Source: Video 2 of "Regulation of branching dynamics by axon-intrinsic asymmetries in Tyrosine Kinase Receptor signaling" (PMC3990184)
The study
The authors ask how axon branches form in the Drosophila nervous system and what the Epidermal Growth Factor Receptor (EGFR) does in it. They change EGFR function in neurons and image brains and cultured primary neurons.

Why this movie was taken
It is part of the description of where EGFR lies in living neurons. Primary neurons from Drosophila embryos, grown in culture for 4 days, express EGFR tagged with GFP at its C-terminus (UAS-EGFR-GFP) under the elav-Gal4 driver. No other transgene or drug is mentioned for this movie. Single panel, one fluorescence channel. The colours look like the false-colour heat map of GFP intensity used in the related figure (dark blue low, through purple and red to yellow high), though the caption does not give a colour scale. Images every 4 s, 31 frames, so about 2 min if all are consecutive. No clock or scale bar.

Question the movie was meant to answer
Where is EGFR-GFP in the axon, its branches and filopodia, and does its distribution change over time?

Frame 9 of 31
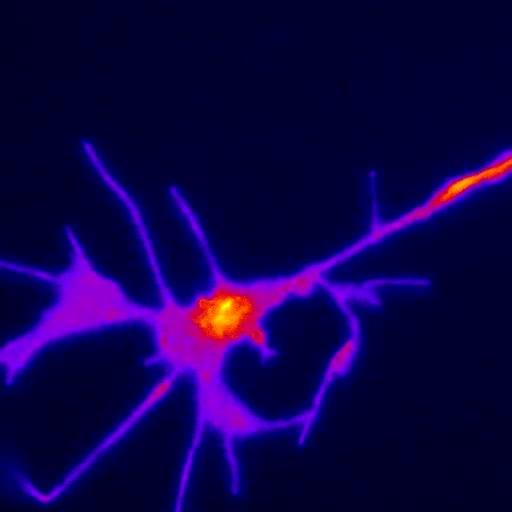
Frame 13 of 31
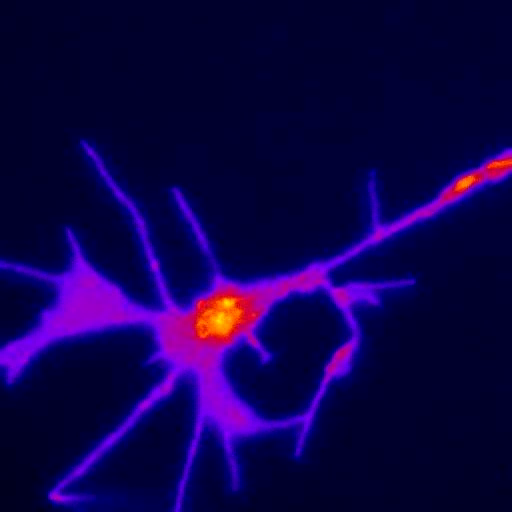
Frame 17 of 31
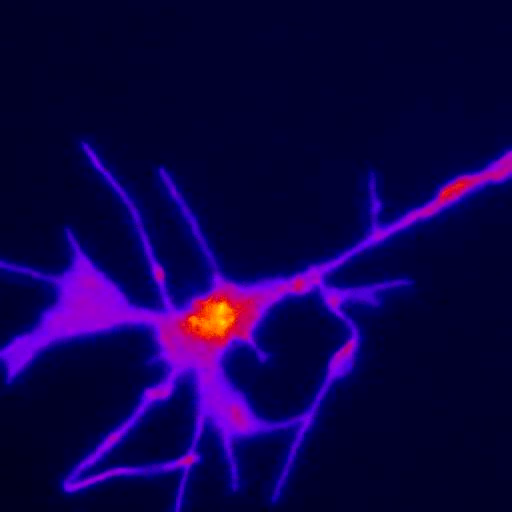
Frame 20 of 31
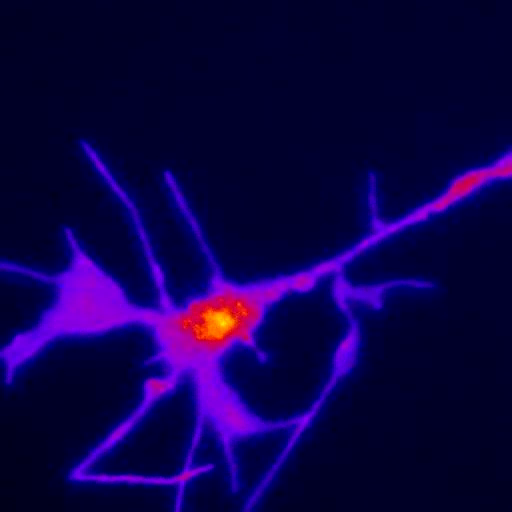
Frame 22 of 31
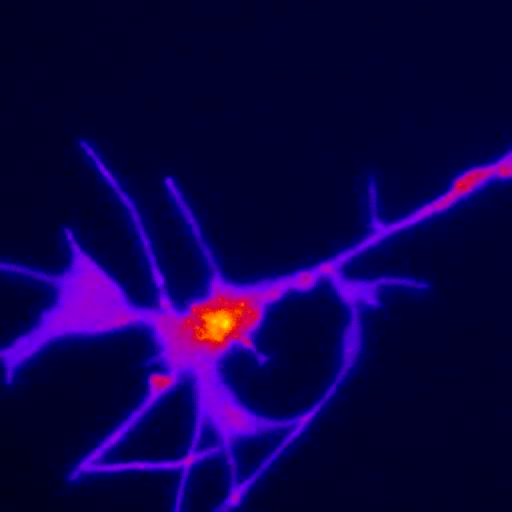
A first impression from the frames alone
The basal receptor pool lasts about as long as the process is slack, as if it stored slack membrane. Frames: EGFR-GFP gathers near the base at frames 7-9, around when the distal part loses its straight course. It becomes a buckled thickening (15-18), compacts and creeps inward (19-26), then disperses at the centre's edge (27-29) as the process straightens and its far end advances. Inference: when a filopodium loses its distal anchor, surplus membrane may gather at the base and be released on straightening. Local receptor brightness would then report mechanical state as well as trafficking. The pool starts to form slightly before the clear kink, so the kink need not be the cause; the folded-back end overlaps the area around frames 24-28 and may add signal.

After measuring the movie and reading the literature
Bright swellings at filopodium bases: crumpling, not proven storage
In one cultured fly neuron, a long thin process folds while two separate receptor-bright swellings form near its base; the last flare is partly the folded arm lying on top, and a new tip grows instead of the fold opening, so the movie does not show stored membrane being released.

The storage idea could not be tested directly: there is no membrane or actin marker, no 3D stack and no imposed slack. What can be measured in this one process does not support it.

A long process loses its straight distal course at frames 8-9, folds back by frame 15, and has EGFR-GFP-bright swellings near its base. Signal is unsaturated and bleaching small. The swelling is not one pool. The first grows on a straight segment at frames 6-12 and fades by frames 13-15. A second begins farther out at frames 15-16 as a sideways buckle, compacts and creeps inward. The peak at frames 24-27 coincides with the folded arm landing on the shaft, with proximal signal rising from 46k to 77k in two frames; overlap contaminates it.

The process does not visibly unfold. From frame 21 a thin spur grows from the elbow while the arm is still folded; the arm then collapses onto the shaft. Marks on shaft or merged arm still move inward at frames 27-30.

A rough budget points the same way. As the path shortens from about 199 to 155 px, the basal window gains about a fifth of what the missing length would hold, while the rest of the shaft brightens. Against this budget, limb signal rises to 112k at frame 12 before returning to 95-96k.

Among six filopodia examined informally, three pair slack with a basal bright spot and three do not. In Video 1 the centre filopodium brightens before it kinks, while its neighbour is bright when straight and dims on bending. This sample shows no link.

For pool 2, crowding and buckling of inward-moving shaft material is the best account (about 50%): marks moved inward in 7 of 7 frame steps between frames 15 and 22, in both windows. Pool 1 does not fit this, since mid-shaft marks show no steady inward motion then; a carried lump or endosome cluster is likelier (inference). Actin as driver is untested.

Basal kinking and collapse of neuronal filopodia are known (PMC9068697), as are filopodial buckling (PMC8960877) and membrane reservoirs (PMC4490354). The source paper reports EGFR moving in and out of filopodia and higher maxima in retracting ones, without folds or basal pools in Figs 5, 5-S1, 5-S2 and 6 or the passages read. What remains is a caution: overlap alone can raise a filopodium's maximum GFP, and shape may do so too.

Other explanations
1. Basal store of slack membrane released on straightening (about 10-15%). For: a pool is present for most of the folded period; Video 1 centre; and the short process in frames 1-6, which kinks at frame 3 and leaves a bright spot near its base at frame 5. Against: two pools, the first gone about when the fold is forming; only about a fifth of the deficit at the base; a new spur rather than visible unfolding. Informal count of filopodia examined, not a systematic sample: 3 of 6 pair slack with a basal bright spot (the folded process, the short process, Video 1 centre); 3 of 6 do not (upper-left in this movie, lump moving 50 to 38 px at frames 12-17 with peak/flank 1.98 and little change of path; Video 1 left, 145 at frame 21 to 87 at frame 29 as it bends; Video 3 slack filopodium without a distinct pool). The count gives no support for a link.
2. Receptor-carrying endosomes or membrane lumps moving inward (about 25%; the likelier reading of pool 1). For: pool 1, the upper-left lump, and the paper's Rab5/Rab11-positive EGFR granules in fixed cells. Against: pool 2 has the shape of a buckled shaft.
3. Optics as the whole account: overlap, tilt, focus (about 10-15%). For: overlap at frames 24-27 is seen; the distal arm is out of focus at frames 8-14 and 23; Video 1's spot appears abruptly as its tip sharpens. Against: no second arm lies over the base in pool 1 or in frames 15-23.

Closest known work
Nearest: PMC9068697 (opened in passages): neuronal growth-cone filopodia kink, wave and collapse near flexible cofilin-rich bases. Same: basal kinking and collapse in neurons. Differs: actin and cofilin labels, no receptor. Left as new: only the EGFR-GFP signal in such an event, and the elbow spur, in one process.
PMC8960877 (opened in passages): filopodia twist, sweep in 3D and buckle; integrin-bound beads move inward. Differs: no basal receptor pool.
PMC4490354 (opened in passages): stretch release makes bright membrane reservoirs, resorbed in about 2 min. Same: the stored-membrane idea. Differs: adherent cell membrane, not filopodia.
PMC2518865 (abstract only): virus particles carried inward along filopodia.
PMC11527427 (abstract only): Myo10 enriched at both filopodial ends.

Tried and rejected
Bleaching and saturation as causes: rejected. One continuous pool: rejected. Fold opening: not seen; an elbow spur grows instead. Lower-middle process as a taut control: rejected, the swinging arm crosses it and makes moving bright spots. Transverse width for doubled arms: shows the arm near the shaft at frame 24 (sd 9.1 and 7.0 px at 60 and 80 px) but cannot separate arms later. Mark speeds at frames 3-5 and 22-26 are unreliable (low correlation, or at the search limit), as are steps 13-15, 26-27 proximal and 30-31, which reach the search limit in at least one window. Video 3 was viewed, not measured.

